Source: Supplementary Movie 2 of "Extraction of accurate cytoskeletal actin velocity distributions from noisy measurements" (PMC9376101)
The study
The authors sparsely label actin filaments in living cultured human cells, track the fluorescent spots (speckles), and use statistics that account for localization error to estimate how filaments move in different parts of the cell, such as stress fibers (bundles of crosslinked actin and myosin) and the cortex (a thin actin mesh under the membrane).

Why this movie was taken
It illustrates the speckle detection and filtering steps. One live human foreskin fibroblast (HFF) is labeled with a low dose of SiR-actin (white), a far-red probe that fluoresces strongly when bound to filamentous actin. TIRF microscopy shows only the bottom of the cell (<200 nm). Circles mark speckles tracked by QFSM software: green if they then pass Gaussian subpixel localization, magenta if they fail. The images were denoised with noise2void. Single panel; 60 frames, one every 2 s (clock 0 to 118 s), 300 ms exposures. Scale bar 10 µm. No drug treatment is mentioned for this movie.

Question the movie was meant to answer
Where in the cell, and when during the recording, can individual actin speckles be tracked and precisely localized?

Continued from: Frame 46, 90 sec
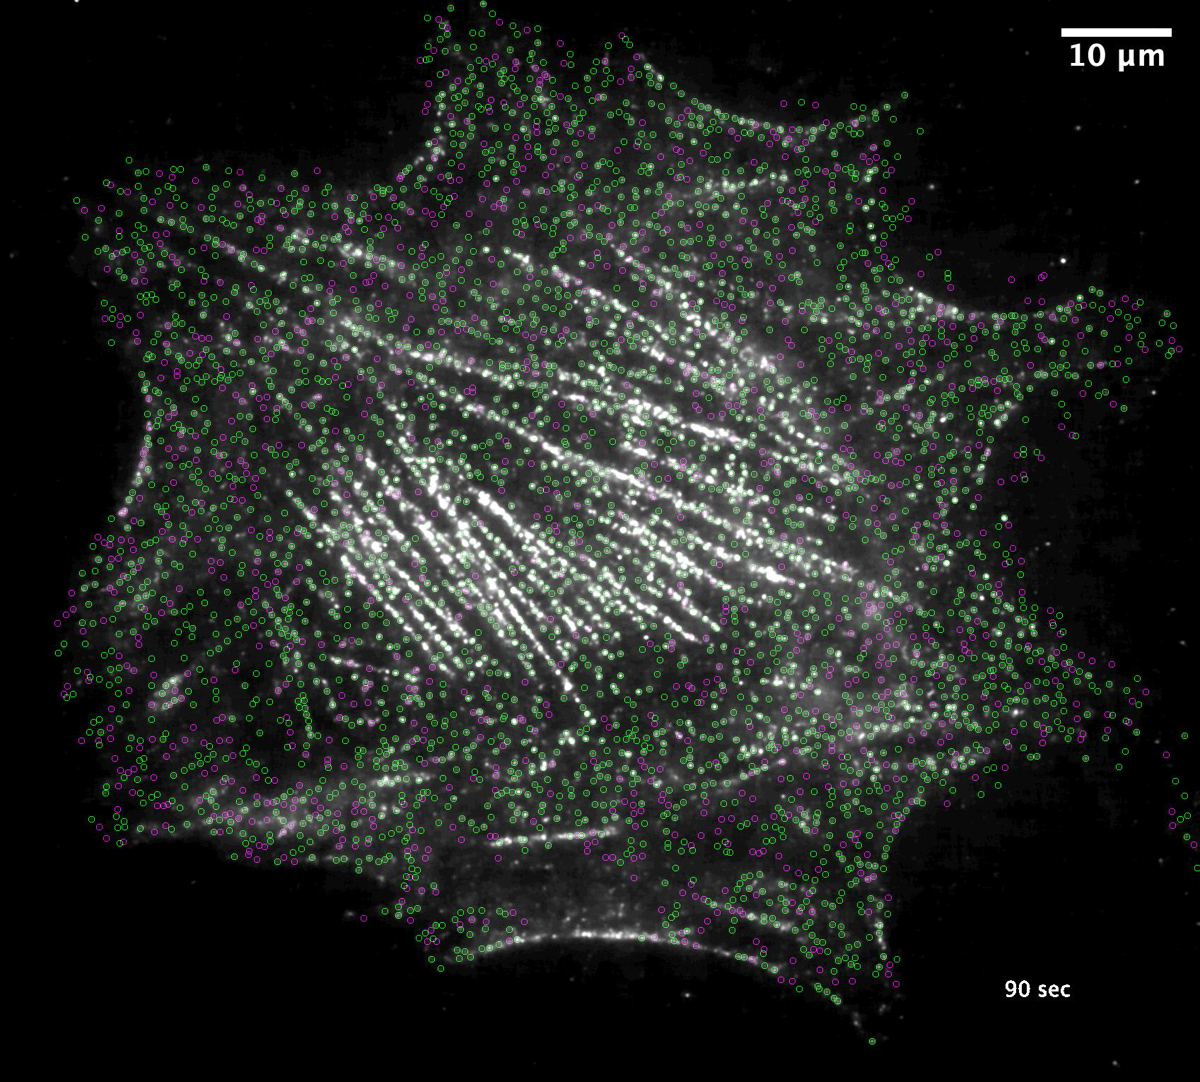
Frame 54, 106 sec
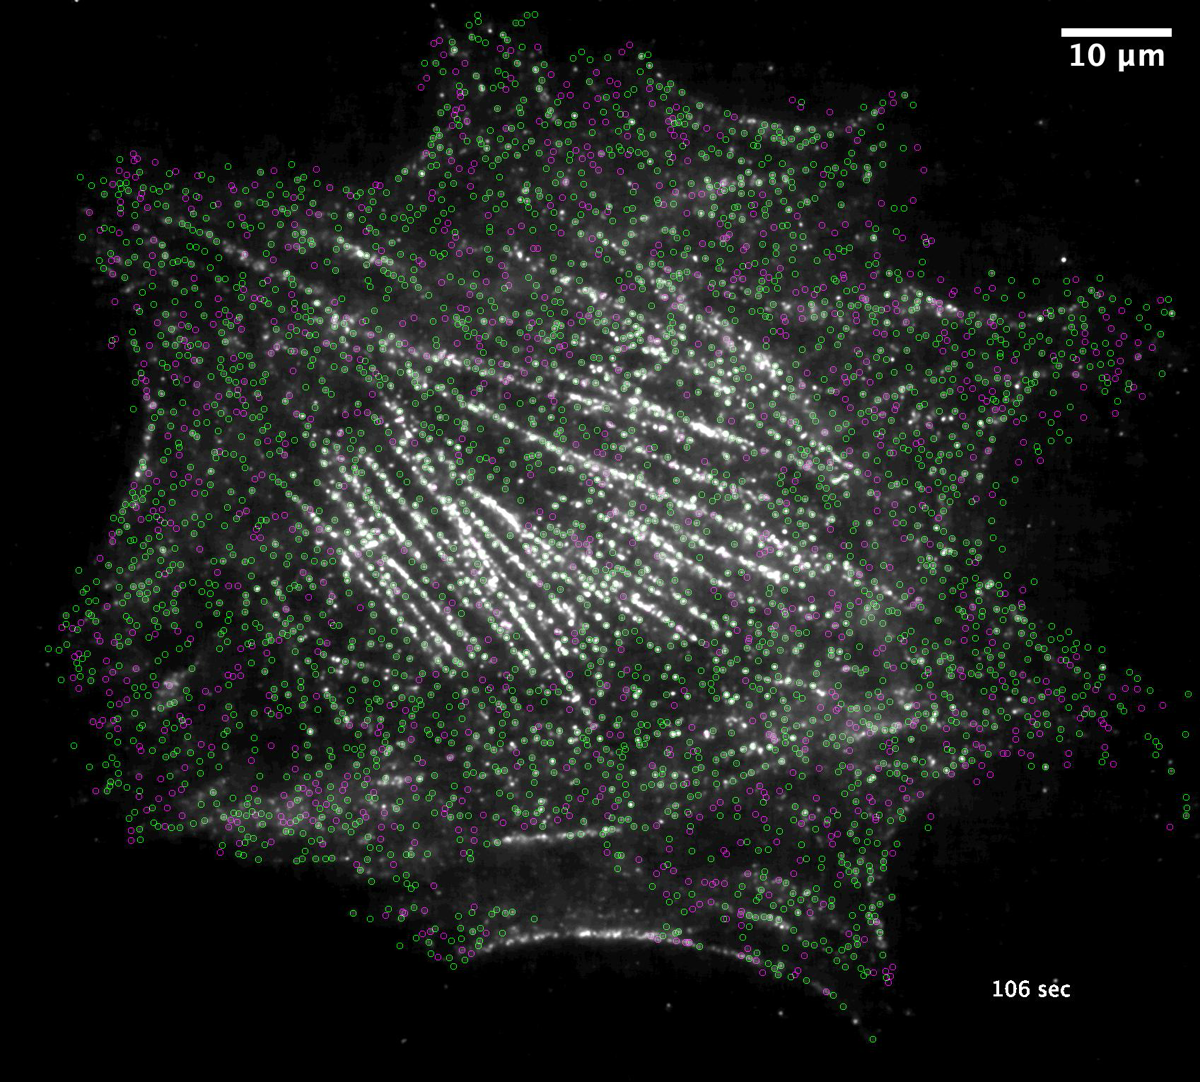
The fibroblast stays in isometric contraction: the central stress fibers keep their angles, and the concave edges stay strung between the same corners. Actin in the outer 12 µm still creeps inward at about 2 nm/s, while the bulk speckle pattern of the central fibers is nearly stationary. Several bright label clusters there remain near their 90 s positions, as expected if bulk sliding is slow, though individual filaments could still move within the bundles.

Label loss has slowed and is shared by thick and thin structures. The isolated short bundle, the short bundle beneath the upper concave edge, the side arcs and the shallow central fibers each lose roughly 10 to 20% of their signal. The bundle beneath the concave edge stays on its line as scattered beads, and the isolated bundle is dimmer and still beaded, so neither structure visibly breaks. The cell edge does not relax either, so bleaching or probe loss explains this better than loss of tension-bearing filaments, although local turnover remains possible.

Tracked speckles fall by nearly a tenth, to about 4,450, with most of the drop in fibers and arcs. Label in some of these structures may now be sparse enough to limit tracking. Cortex and thinned fibers still yield many passing speckles, and the isolated bundle now shows several along its length, while the densest fiber cores remain poorly resolved.

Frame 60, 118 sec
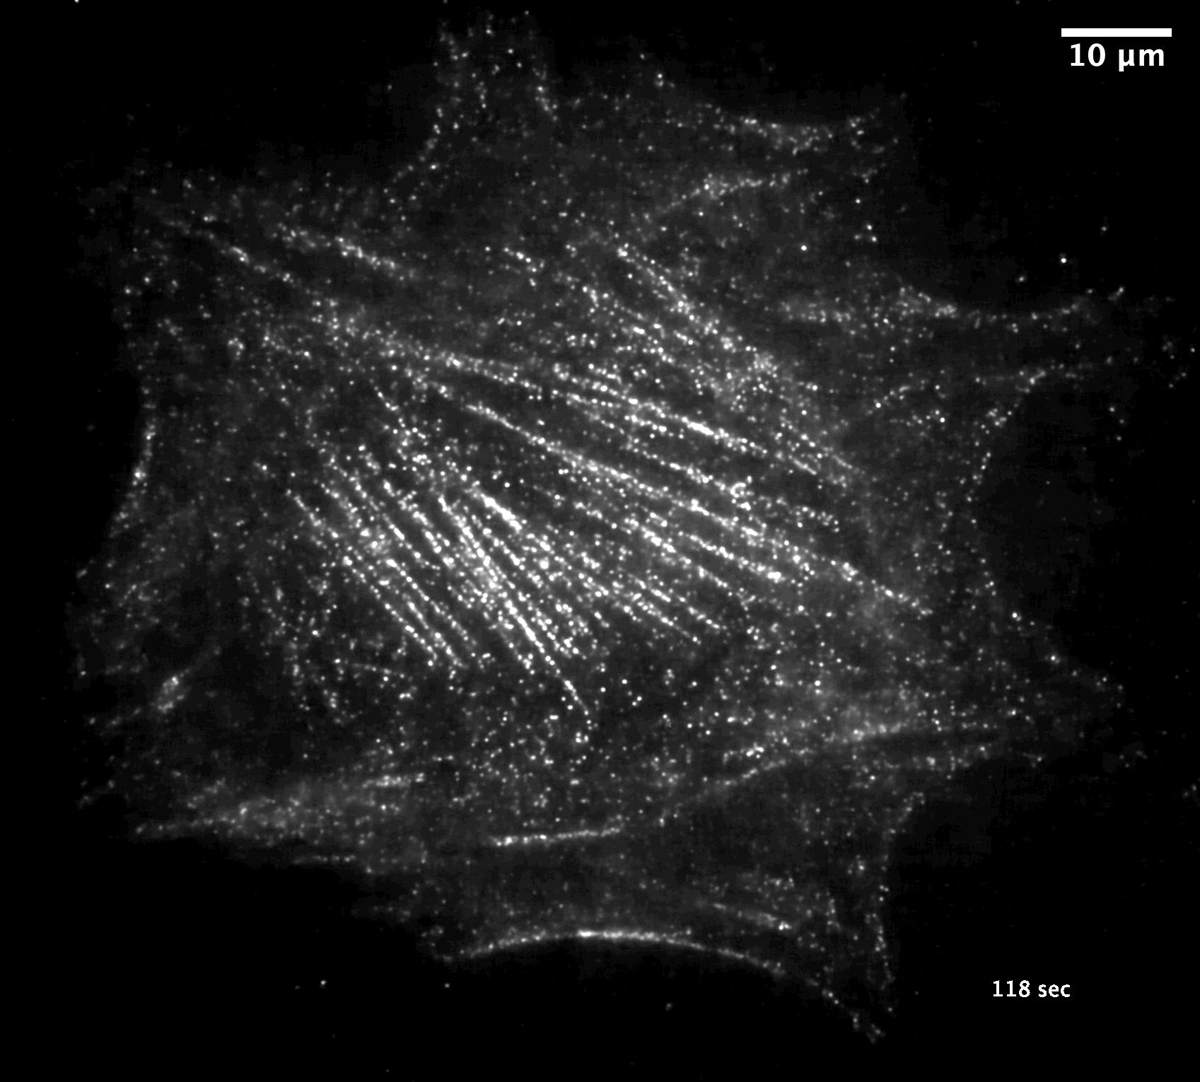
The fibroblast ends the recording still in near-isometric contraction: central stress fibers keep their ends and angles, and the concave edges remain strung between the same corners. Over two minutes the arcs shift by no more than about 0.2 µm, yet the actin behind the margin creeps inward at about 2 nm/s throughout, roughly a quarter of a micrometer in total. The outer network is therefore moving while the cell outline holds, and the central fibers barely move as wholes.

Tracked speckles thin out from about 110 s, fall to about 1,500 at 116 s and are absent at 118 s, yet cortex and fibers remain full of separate labels and the SiR-actin signal is nearly level. Actin therefore did not disappear. Most speckles circled at 116 s were also circled at 114 s, and the first frame was similarly sparse, so the tracker probably requires a speckle to persist over several frames, which the ends of the recording cannot satisfy.

SiR-actin beads still merge in the densest fiber cores and in the middle of the long arc, where dense label still limits localization. The strip beside that arc again shows separate faint speckles, so actin is present there although it was hardly tracked.

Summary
This fibroblast holds its shape by balancing contraction against anchorage. In fibroblasts, myosin II pulls on crosslinked stress-fiber filaments, focal adhesions usually resist that pull, and a thinner cortex turns over between the fibers. From 0 to 118 s the central stress fibers keep their courses and the concave, actin-lined edges stay strung between the same corners, shifting by no more than about 0.2 µm, with no visible break, retraction or broad lamellipodium. Near-isometric contraction is the likely reading, although neither force nor myosin was measured. Behind this fixed outline, actin in the outer 12 µm creeps inward at about 2 nm/s throughout, while the center and its fibers move well under 1 to about 1.5 nm/s on average.

The most conspicuous change is in the label. SiR-actin signal falls across fibers, arcs and cortex: cortical signal drops to about 60% by 26 s and 45% by 58 s, then levels off. The thick bundles start saturated, which hides their early loss, and turn into beaded strands. Because the architecture survives, bleaching is more likely than actin disassembly, with probe unbinding possible. Loss is uneven: after 58 s the side arcs lose about 40 to 50%, central fibers nearer a quarter. Beads along the fibers mostly appear and vanish in place rather than slide.

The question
The movie answers this largely. Speckles are tracked and pass localization most readily in cortex between and around the stress fibers and in the cell corners. Thick bundles are inaccessible at 0 s; by 26 s their margins, and by 58 to 90 s many whole fibers, resolve into passing speckles. Tracked speckles rise from about 1,550 at 0 s to 3,000 at 10 s, 4,750 at 58 s and a peak near 4,900 at 84 s, then slip to about 4,450 at 106 s as label grows sparse. From 2 s until the last few frames the passing share stays near 70%, so thinning the label adds trackable speckles rather than raising the success rate. The shortage at 0 s and the fall from about 110 s to none at 118 s are probably limits of tracks that need several frames. The densest cores remain difficult. The strip between the isolated short bundle and the long arc shows speckles but almost no circles inside a sharp border, so it was probably not analyzed. Passing circles outside the cell, present from 0 s, show that passing does not prove a speckle is cellular actin, and precision itself is not displayed.

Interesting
First, the central fibers form two sets, one steeper and one shallower, converging toward one side of the cell. They may pull along different axes onto shared anchorage. The geometry is clear; the mechanics are a guess. Paxillin imaging with traction force microscopy, plus laser cuts of one set, would test it.

Second, the outer actin flows inward, about a quarter of a micrometer in two minutes, while the edge stays put. In U2OS cells a myosin-dependent lamellar flow runs at about 0.3 µm/min (PMC3726642), roughly twice as fast. New filaments must probably be added near the margin to sustain it. Confidence is high for the average direction, moderate for the speed, low for the cause. Repeating the movie with blebbistatin, and with an imaged adhesion marker, would test whether myosin drives it past fixed anchors.

Third, the isolated short bundle and the arc on one side are about equally bright at 0 s, yet by 116 s the bundle keeps more than twice the arc's signal. Slower actin or probe exchange in the bundle is one explanation; uneven illumination is another. Confidence is high for the difference, low for the cause. FRAP of GFP-actin in both structures, with an illumination map, would separate them.

